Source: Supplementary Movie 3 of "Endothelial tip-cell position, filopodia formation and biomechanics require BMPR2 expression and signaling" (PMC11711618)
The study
The authors lower or restore BMPR2 in human endothelial cells and zebrafish, and study filopodia, migration, sprouting in 3D gels and the mechanical interaction of sprouts with the surrounding matrix.

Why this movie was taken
It supports the 3D traction force microscopy, in which sprouts in gel are imaged before and after a drug that acts on the cytoskeleton. Wild-type (BMPR2wt) human EA.hy926 endothelial cells were coated onto Cytodex 3 microcarrier beads, embedded in fibrin gel and left to sprout in full medium. Left panel: 10 µM cytochalasin D, which blocks actin polymerisation. Right panel: 10 µM Y-27632, an inhibitor of Rho kinase (ROCK). The panels show different sprouts. Images are greyscale, apparently transmitted light, with no fluorescent marker. The movie covers 60 min of treatment; the file holds only about five distinct images, the exact interval is not stated, and no clock or scale bar is visible.

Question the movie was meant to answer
What happens to the sprouts during treatment with each drug, and how do the two treatments compare?

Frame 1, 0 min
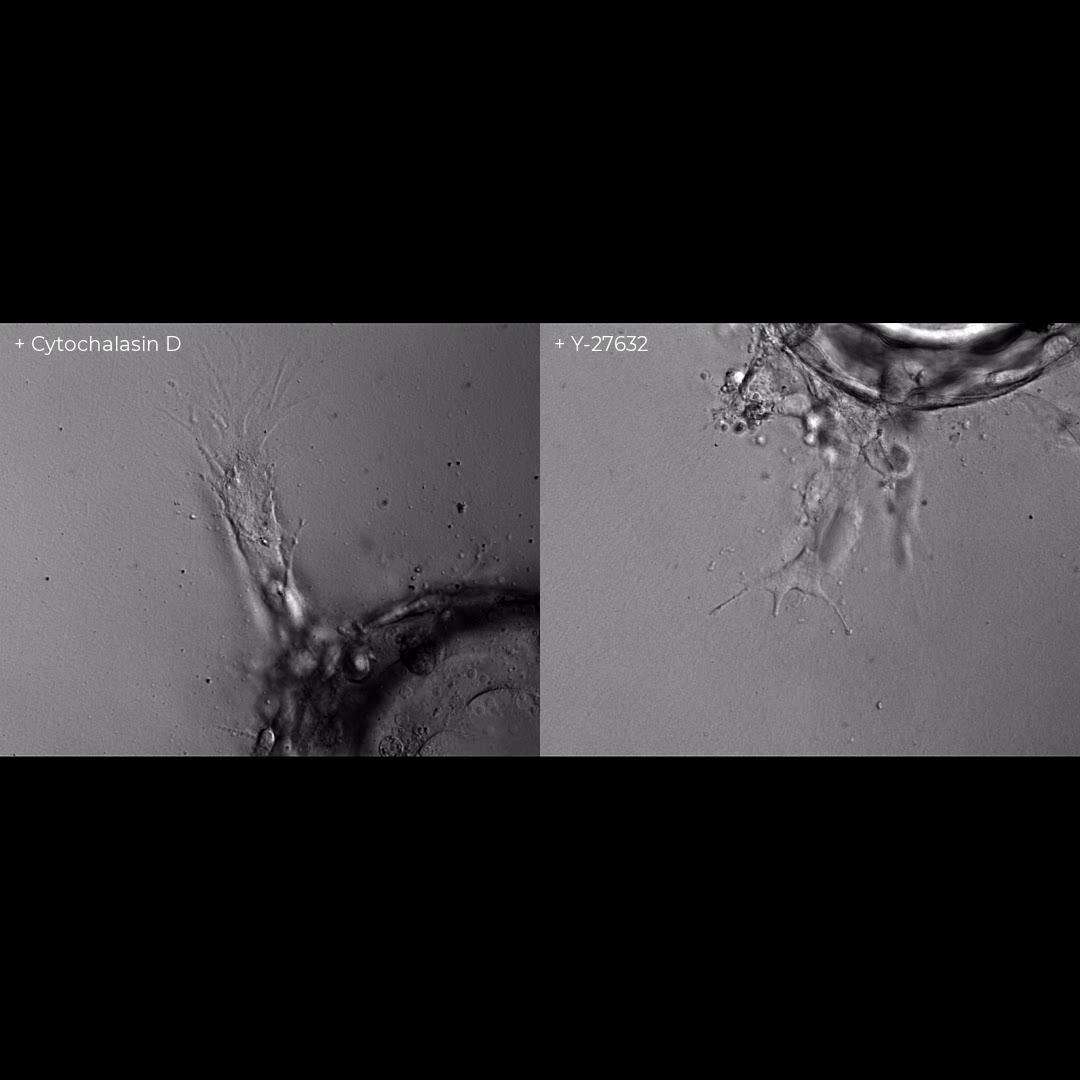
Endothelial cells have left the bead surface and invaded the fibrin as multicellular sprouts, each led by tip cells that probe the gel with thin protrusions while the cells behind keep the stalk joined to the bead. In such sprouts, actin polymerisation extends filopodia and lamellipodia, integrins couple actin to fibrin, and myosin II, activated largely through ROCK, pulls on those anchors, so the matrix is held under strain. The two drugs attack this machinery at different points: cytochalasin D caps filament barbed ends, stopping growth and eventually breaking up the network, whereas Y-27632 lowers myosin contractility but leaves polymerisation possible. Traction microscopy needs a relaxed gel as its reference, so the question is how each drug changes the sprout that was pulling.

At the start both sprouts look spread and anchored. The cytochalasin sprout is a thick, elongated stalk whose front opens into a fan of long, fine processes, and a spindle-shaped cell on its flank extends a slender, branched one. The Y-27632 sprout ends in a cell with several tapering arms, drawn into concave edges between them, a shape that suggests tension between adhesions. Rounded, granular bodies beside its bead are probably dying cells or debris. Force itself is not visible here.

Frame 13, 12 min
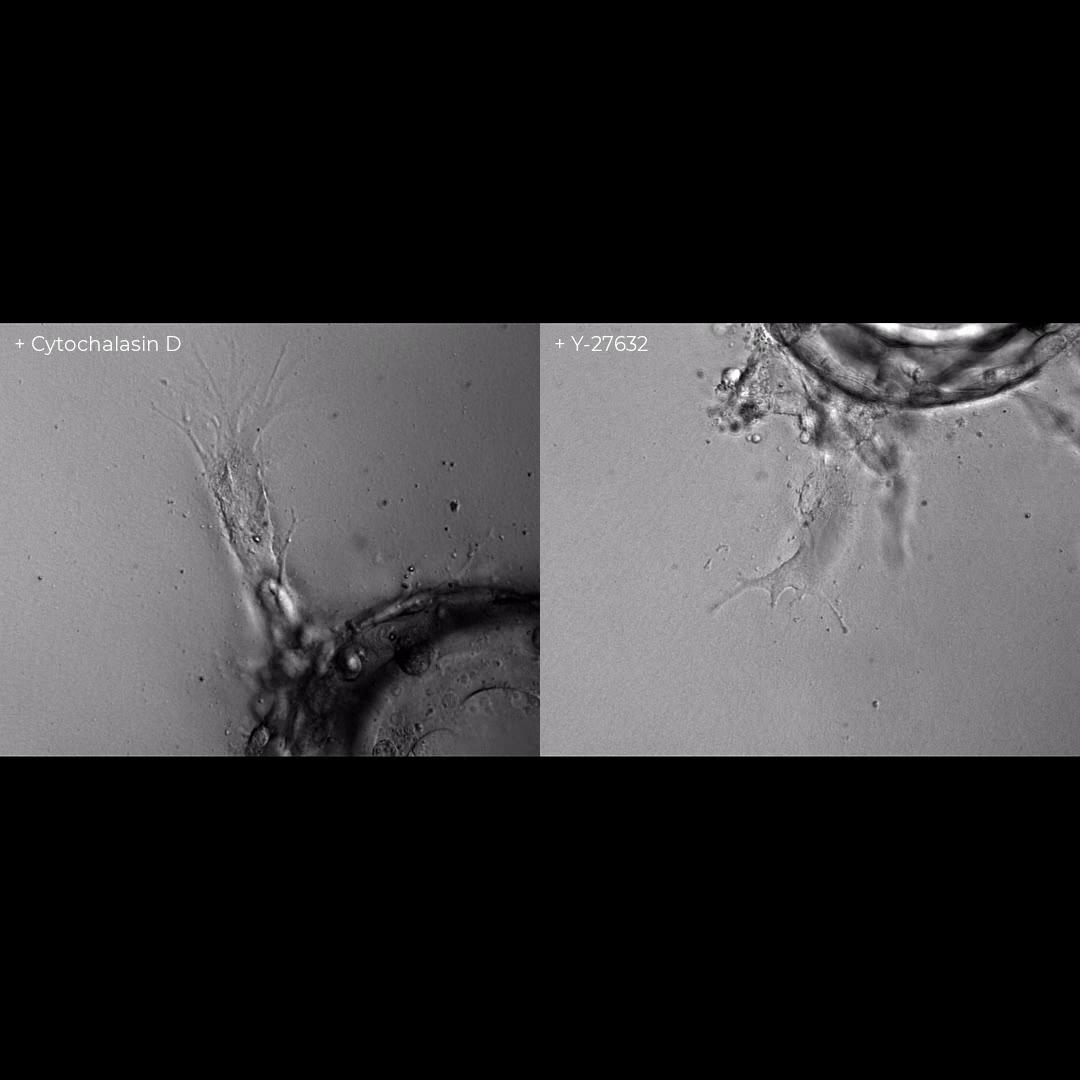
Neither sprout has collapsed after 12 min, so losing new actin growth or ROCK activity has not yet undone the anchorage to fibrin. In cytochalasin D, the leading fan still holds long processes, and the flank cell keeps its slender, forked one at about the same reach. Existing filaments and integrin attachments, perhaps helped by microtubules, probably still support them. The drug may also still be diffusing through the gel. The stalk looks somewhat slimmer, but a change of focus prevents me from reading that as contraction or relaxation.

The Y-27632 tip cell has drawn in its middle arm, which has lost about a third of its length, while the two outer arms stay extended. Local release of that arm's adhesions would explain this; in other cells, ROCK inhibition shrinks focal adhesions within 30 min without removing all of them (PMC12386929). The margin beside it now shows small arcs and points, but this sprout has also gone out of focus, which reverses its edge contrast and exaggerates the scalloping. The arcs are still concave, so shape alone cannot show whether tension has fallen; cortical tension or persistent anchors could maintain them.

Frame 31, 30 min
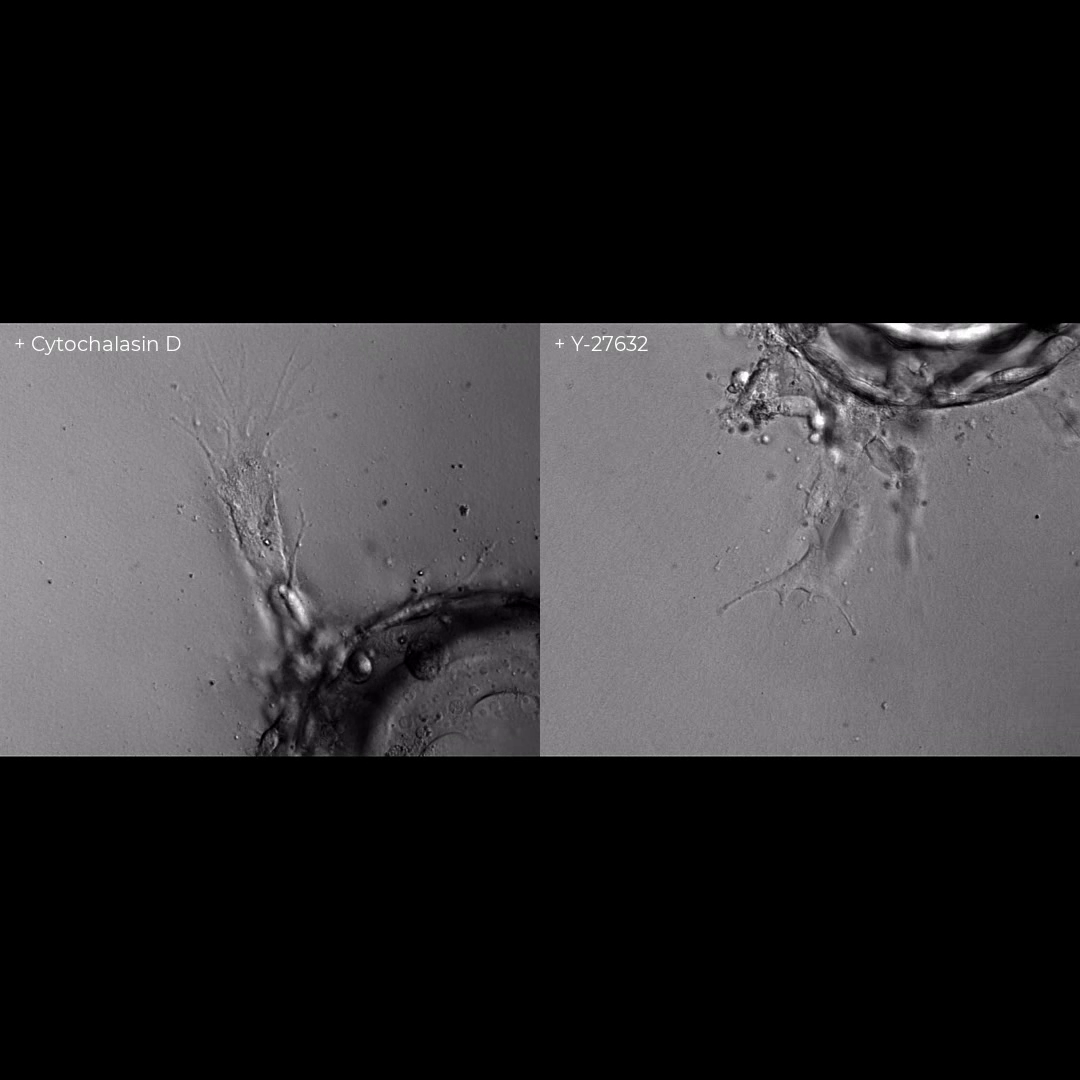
Both sprouts remain attached to the fibrin at 30 min, so neither drug has yet caused wholesale retraction. The sprouts, beads and nearby particles have moved together, so that displacement is drift and not migration or clear gel recoil. In cytochalasin D, the stalk keeps roughly its length and width, but the fan's outermost process now ends about a tenth short of its first reach, while its neighbours persist. The flank cell's main process also keeps its reach, but its finest side branch, a faint thread at 12 min, is now barely traceable beyond a short stub. Loss of actin support could explain both, though so could a small focus change. The older processes are probably still held by stable filaments and adhesions.

The Y-27632 tip cell keeps both outer arms at about their previous reach, and its middle arm has shortened no further since 12 min. Small points still stand along the edge, and the cell body between the arms looks thinner, which refocusing could explain. Lower ROCK activity commonly gives endothelial cells slender, branched shapes, but persistent arms do not prove persistent traction: adhesions can hold a relaxed cell in place.

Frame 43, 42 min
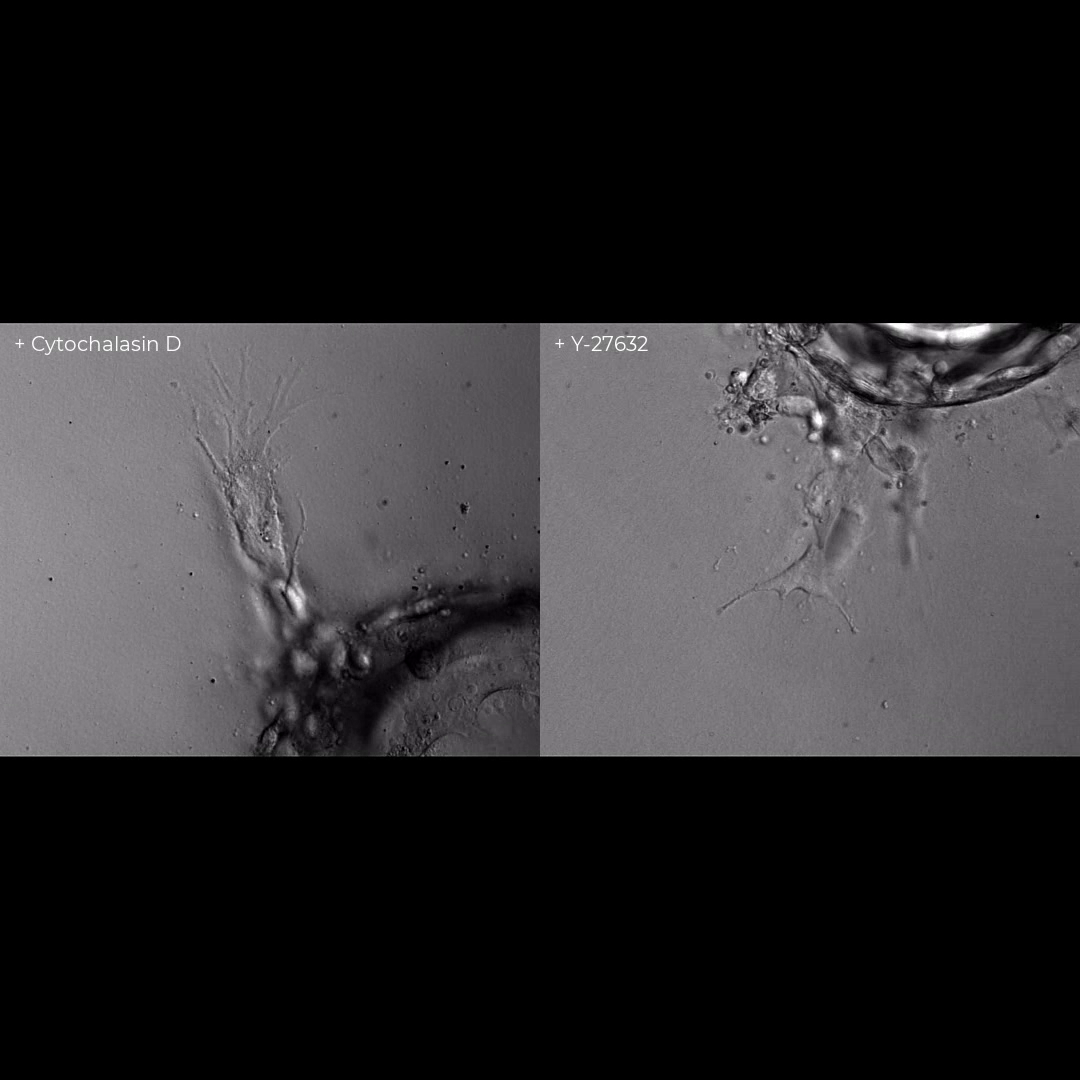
The cytochalasin-treated cells have begun to draw in at 42 min, though the sprout is still anchored. The leading cell's rear margin, which ran straight back into the stalk on one flank, now curves inward as a smooth arc, and granules in the cell have moved slightly toward its tip. A long spindle cell flattened on the bead has gathered into brighter, rounded lobes. The fan's outermost process now ends or bends at about half its original length, while the other long ones persist, and a delicate process from cells on the bead is no longer traceable. The flank cell's main process has lost its side stub but none of its reach. With barbed ends capped, processes cannot replace the actin they lose, so the weakest-anchored would probably fail first; a change of focal plane may hide some of them.

In Y-27632, the tip cell holds both outer arms while its middle arm withdraws to a short stub. A faint thread continues from the stub along the arm's former path, probably a retraction fibre left on surviving attachments. A neighbouring fine point remains, now as a thin process. This looks like release of one arm while its neighbours hold. Particles on the long-arm side of this sprout have moved away from those on the other side by about 1% of the span between the outer arm tips, a first hint that the gel may be relaxing, with no collapse of the cell.

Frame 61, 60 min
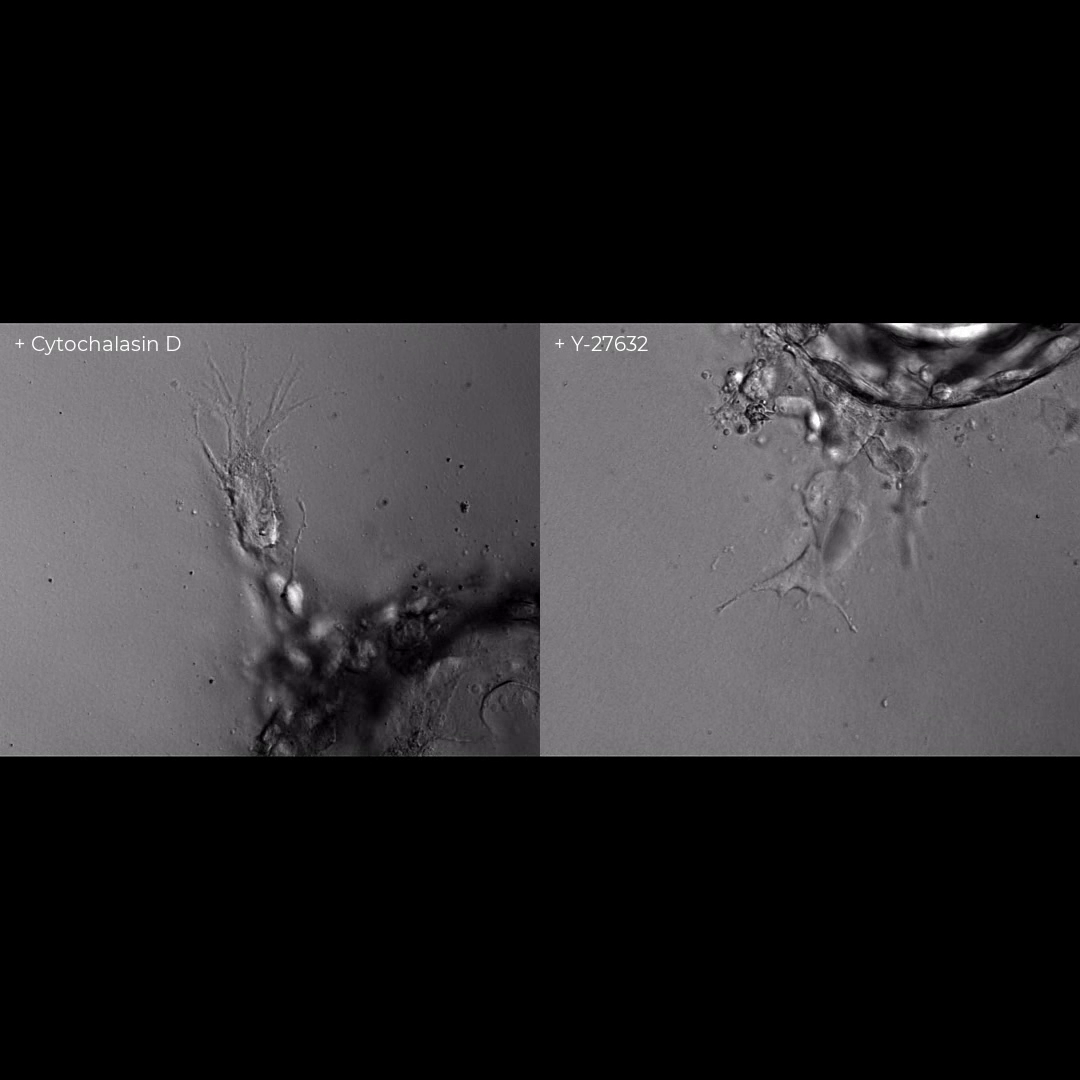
The cytochalasin-treated cells now clearly draw in their bodies while most of their thin processes stay anchored in the fibrin. The leading cell has shortened by about a quarter: its rear is blunt and compact, and only fine strands cross the gap to the stalk. The flank cell's body has gone from spindle-shaped to ovoid, and its process, its tip still in place, is thinner, kinked and beaded. Cells along the bead have rounded further into clumps, although defocus exaggerates this. Gel particles beside the leading cell have moved outward and toward its tip, by about 3% of the cell's length, while particles farther away have not. That local recoil suggests the cell is releasing an inward pull even as it compacts. In other cells cytochalasin D leaves myosin II phosphorylated (PMC12386929), so myosin could still gather the broken actin; surviving adhesions and microtubules probably hold the strands.

In Y-27632, the tip cell stays spread between its two outer arms, its middle arm still a stub and the neighbouring process slightly longer. The cell behind it now shows a smooth, rounded rear outline, though a focus change may contribute. Particles on the long-arm side have moved farther from those on the other side, to 2 to 3% of the span between arm tips. This fits a relaxing gel, but the shift does not fade with distance, so slow movement of the whole gel is possible. By shape, cytochalasin has the stronger late effect; both gels may be relaxing.

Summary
Endothelial sprouts hold fibrin under strain by coupling integrin adhesions to actin, which myosin II pulls, largely under ROCK control. Cytochalasin D blocks filament growth and disrupts the network, whereas Y-27632 lowers contractility but permits polymerisation. At 0 min both sprouts were spread and anchored. Through 30 min, the cytochalasin sprout kept its stalk and most of its fan, while the outermost fan process shortened slightly and the flank cell's fine side branch faded. At 42 min the leading cell's rear margin curved inward, a cell on the bead gathered into lobes, and the outermost process reached only about half its first length. By 60 min the leading cell had shortened by about a quarter, with fine strands to the stalk, and the flank cell was ovoid on a kinked, beaded process. Gel beside the leading cell moved outward and toward its tip. In Y-27632, the tip cell's middle arm shortened by 12 min and was a stub by 42 min, while both outer arms persisted. By 60 min the cell behind it looked rounder, and gel on the long-arm side had moved away from the other side.

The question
The movie answers this partly. Cytochalasin D makes cell bodies compact, starting by 42 min and obvious at 60 min, with most long processes left in the gel. Y-27632 leaves the tip cell spread between two outer arms but withdraws the middle one in steps. Neither sprout fully retracts or detaches. Particles in the gel suggest relaxation in both: a local recoil of about 3% of the leading cell's length in cytochalasin, and a shift of similar size in Y-27632 that does not fade with distance and so may include slow movement of the whole gel. The movie cannot rank the drugs by traction released, because these are displacements in one plane. The file holds six images, and a last one after the 60 min label keeps the same states. If they are evenly spaced over 60 min, the labels 30, 42 and 60 min would be about 24, 36 and 48 min. One sprout per drug, no untreated control and changing focus also limit the comparison.

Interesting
1. Under cytochalasin, thin processes outlast the spread cell body (60 min) while nearby gel recoils. Microtubules and surviving adhesions may support them, so residual traction could remain in the reference state; in flat cultures some small focal adhesions survive cytochalasin (PMC12386929). Persistence is fairly certain for most processes, its cause speculative. Test with live actin and tubulin labels, nocodazole added after cytochalasin, and tracked fibrin markers.

2. Compaction appears by the 42 min image and not before, although cytochalasin often acts within minutes on flat cultures. Slow drug entry is a good candidate: in another sprout assay a small dye took about an hour to diffuse through the sample, and relaxation was followed for up to 4 h (PMC6946139). Stable 3D adhesions could also delay it. I am moderately sure of the delay, less of its length. Test by tracking matrix displacement every minute, at several doses and gel depths, with vehicle controls.

3. In Y-27632, one arm retracts stepwise, leaving a faint thread, while its neighbours hold. Adhesions may differ in how much ROCK-driven tension they need. I am fairly sure of the retraction, unsure of the cause, since untreated tip cells also withdraw arms. Test with z-stacks of labelled actin and paxillin, before treatment and after washout.

